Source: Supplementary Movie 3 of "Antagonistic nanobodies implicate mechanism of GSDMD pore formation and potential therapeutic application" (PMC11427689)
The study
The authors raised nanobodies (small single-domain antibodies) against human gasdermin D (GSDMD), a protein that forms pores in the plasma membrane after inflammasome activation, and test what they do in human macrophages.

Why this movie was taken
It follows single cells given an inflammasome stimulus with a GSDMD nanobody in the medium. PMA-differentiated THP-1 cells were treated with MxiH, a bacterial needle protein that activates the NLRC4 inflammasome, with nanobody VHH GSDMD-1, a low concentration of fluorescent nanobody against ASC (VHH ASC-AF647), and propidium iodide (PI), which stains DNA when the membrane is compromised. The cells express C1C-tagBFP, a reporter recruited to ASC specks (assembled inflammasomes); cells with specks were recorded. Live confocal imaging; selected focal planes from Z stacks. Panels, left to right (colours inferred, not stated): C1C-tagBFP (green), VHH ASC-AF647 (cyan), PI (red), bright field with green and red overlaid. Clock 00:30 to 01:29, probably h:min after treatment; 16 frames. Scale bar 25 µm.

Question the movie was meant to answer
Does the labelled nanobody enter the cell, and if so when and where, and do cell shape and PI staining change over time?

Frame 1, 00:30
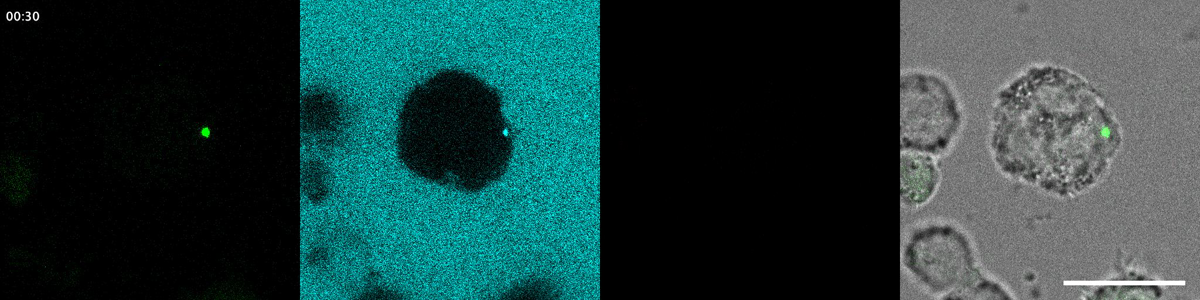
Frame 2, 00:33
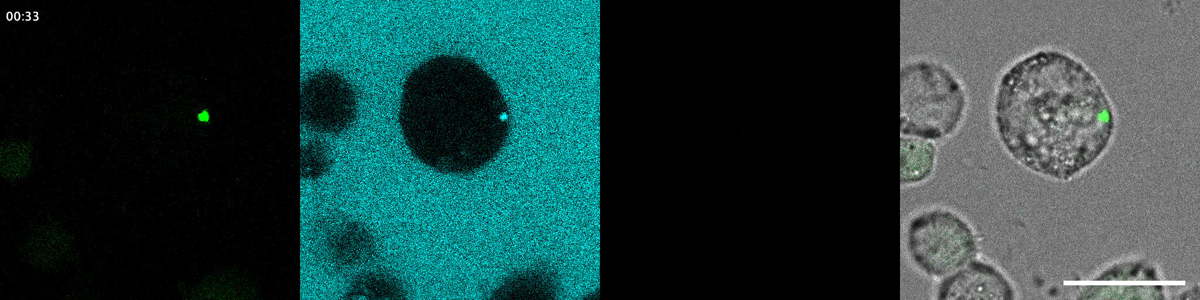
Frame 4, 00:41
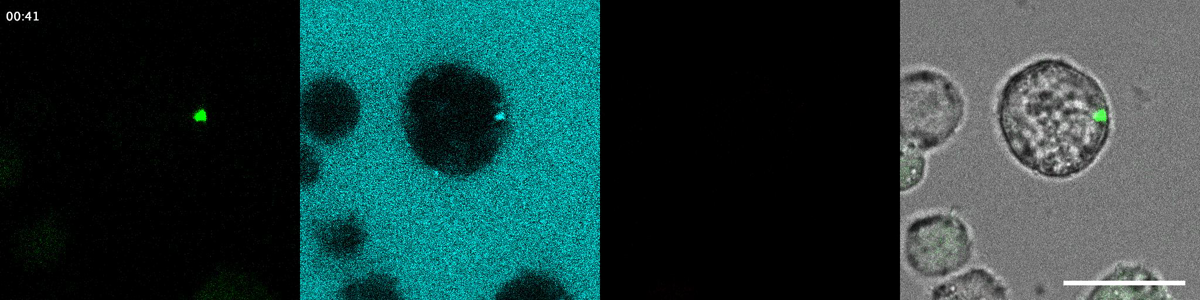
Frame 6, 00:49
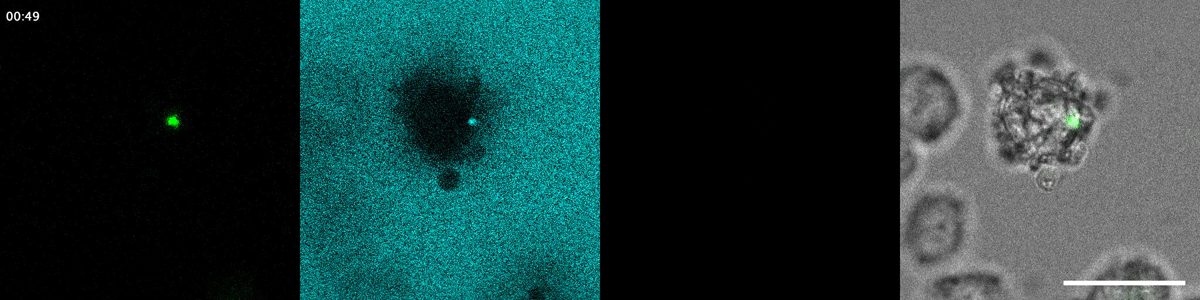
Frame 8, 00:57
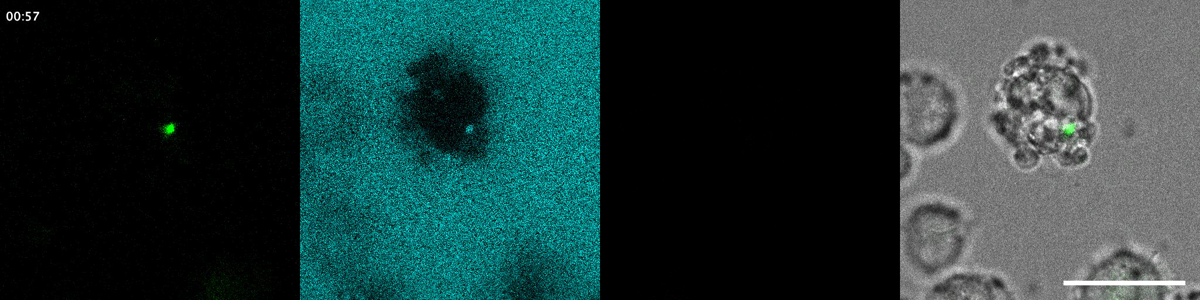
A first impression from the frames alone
ASC speck carries VHH ASC while the cytosol excludes it and PI is undetectable. Seen: from 00:30 a VHH ASC spot sits on the C1C-tagBFP speck, while the surrounding cytosol stays dark and PI is undetectable, well before blebs appear at 00:45. Established: a GSDMD pore should pass PI as well as a roughly 15 kDa nanobody, so leakage is expected to show with both. Inference: a few brief pores may have admitted nanobody that dense ASC sites concentrate, making the speck a more sensitive leak sensor than PI. The freely spreading cytosolic pool would then be too dilute to see. Alternatives are local rupture at the speck, endocytic delivery, or a speck that touches medium through a surface pocket.

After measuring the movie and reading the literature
Tagged nanobody marks inflammasome before cell visibly leaks
A fluorescent nanobody in the medium lights up a macrophage's inflammasome speck while the rest of the cell stays dark and shows no rise in a DNA dye, a result the authors themselves report and attribute to short-lived gasdermin D pores.

Macrophages with an assembled inflammasome normally perforate their membrane with gasdermin D pores and burst. Here the medium holds a pore-blocking nanobody, VHH GSDMD-1, and a little fluorescent nanobody against ASC.

What cannot be tested comes first. None of the movies includes a gasdermin D knockout, a caspase-1 inhibitor or a membrane dye, and in this movie the speck is already labelled at the first frame. The movies show where nanobody accumulates, not the hole through which it came.

The observation itself holds in the one recorded cell. A VHH ASC spot coincides with the C1C-tagBFP speck in 16 of 16 frames, at 1.05-1.5 times the medium through 00:57 and far above the interior, which stays at 0.11-0.19 of medium. PI shows a faint constant haze without a rise, while a neighbour becomes clearly positive. Blebs appear at 00:45. In the first four frames the speck is at the cell edge, so contact with medium is not excluded then.

The sister movies S4 and S5, one field, add three speck-bearing cells. In two, the speck gains label before blebbing within a dark cytosol; in the clearer one it lies 3-5 µm from the lateral edge and rises from 0.35 to 0.93 of medium between 00:37 and 00:53, with blebs at 00:57. The third has a bright speck that stays poorly labelled. This counts against universal labelling but, with S6 frame 5, excludes bleed-through. So 3 of 4 cells under VHH GSDMD-1 agree. In the control movie S6 a cell labels its speck one frame before it fills and takes up PI.

Early gasdermin D pores remain the best explanation, through published controls: caspase-1 inhibition in the source paper and gasdermin D knockout in an earlier paper with the same labelled nanobody under nigericin. That pores are few and brief is inferred. The first reader's nanobody-versus-PI contrast is weaker than stated: the authors say their confocal settings missed sublytic dye entry, SYTOX Green did show some, and two S4/S5 cells gain faint PI after blebbing.

Nothing here is new. The authors built this probe to detect minute uptake, describe speck enrichment without substantial cytosolic or PI uptake, and title the movie accordingly. Their supplementary figures were not available. Interest as a lead is low.

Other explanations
1. tagBFP bleed-through into far-red: contradicted. Display-saturated specks have far-red of 0.15-0.27 (S4 small cell, frames 3-7) and 0.12 (S6 frame 5). About 1%.
2. Speck in a surface pocket or facing the medium: not excluded for frames 1-4 of this cell. Against: it is inside the dark area in frames 5-8, and in S5 the labelled speck is 3-5 µm from the lateral edge. Vertical position is untested, as only one plane is shown. About 9%.
3. Endocytic delivery: the paper reports only minute endocytic uptake and abolition by caspase-1 inhibition. The S4 large cell does contain nanobody-bright compartments from 00:49, so some non-cytosolic nanobody exists in that cell. About 5%.
4. Local rupture at the speck or another caspase-1-dependent lesion: no local halo around the speck in frames 1-8; not directly tested. About 5%.
5. Focus or display artefact: does not explain a spot that follows the speck for 16 frames, but does make intensity changes between frames unreliable.

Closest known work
PMC11427689 (source, opened): same observation, interpretation and sensor logic, with a caspase-1 inhibitor control. Nothing substantive is left as new.
PMC9174887 (opened, passages): nearest outside paper. VHH ASC-AF647 in the medium of nigericin-treated THP-1 ASC-GFP cells labels specks; VX-765 prevents it and GSDMD knockout abolishes uptake and PI (Fig. 4C, EV4A, Movie EV1). Differs: no GSDMD-blocking nanobody, so no apoptotic, PI-low cells.
PMC8748731 (opened, passages): GSDMD pores open and close repeatedly with calcium flares and transient flux of a large molecule. No ASC specks or nanobodies.
PMC10692205 (opened, passages): GSDMD nanobodies that block pores; passages read contain nothing on speck labelling.
PMC12501301, PMC9592600 (search abstracts only): ALIX/ESCRT-III repair removes GSDMD pores.

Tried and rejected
Tested bleed-through (rejected), noise (rejected) and a PI panel blind to bulk uptake (rejected). Rejected the spot doubling at frame 10 as a second influx because focus changed. S4 and S5 share a field (identical values at frames 11-13), so were not counted as independent. Corrected from my first draft: the PI background figure from a check included the panel border; the S5 rise starts from 0.35 at 00:37 for a confidently tracked speck (the 0.14 at 00:33 was a dim object at another position); PI is not strictly at zero background, and rises faintly after blebbing in two S4/S5 cells. Not run because no data exist: GSDMD knockout, non-binding labelled nanobody, membrane dye, full Z stacks.

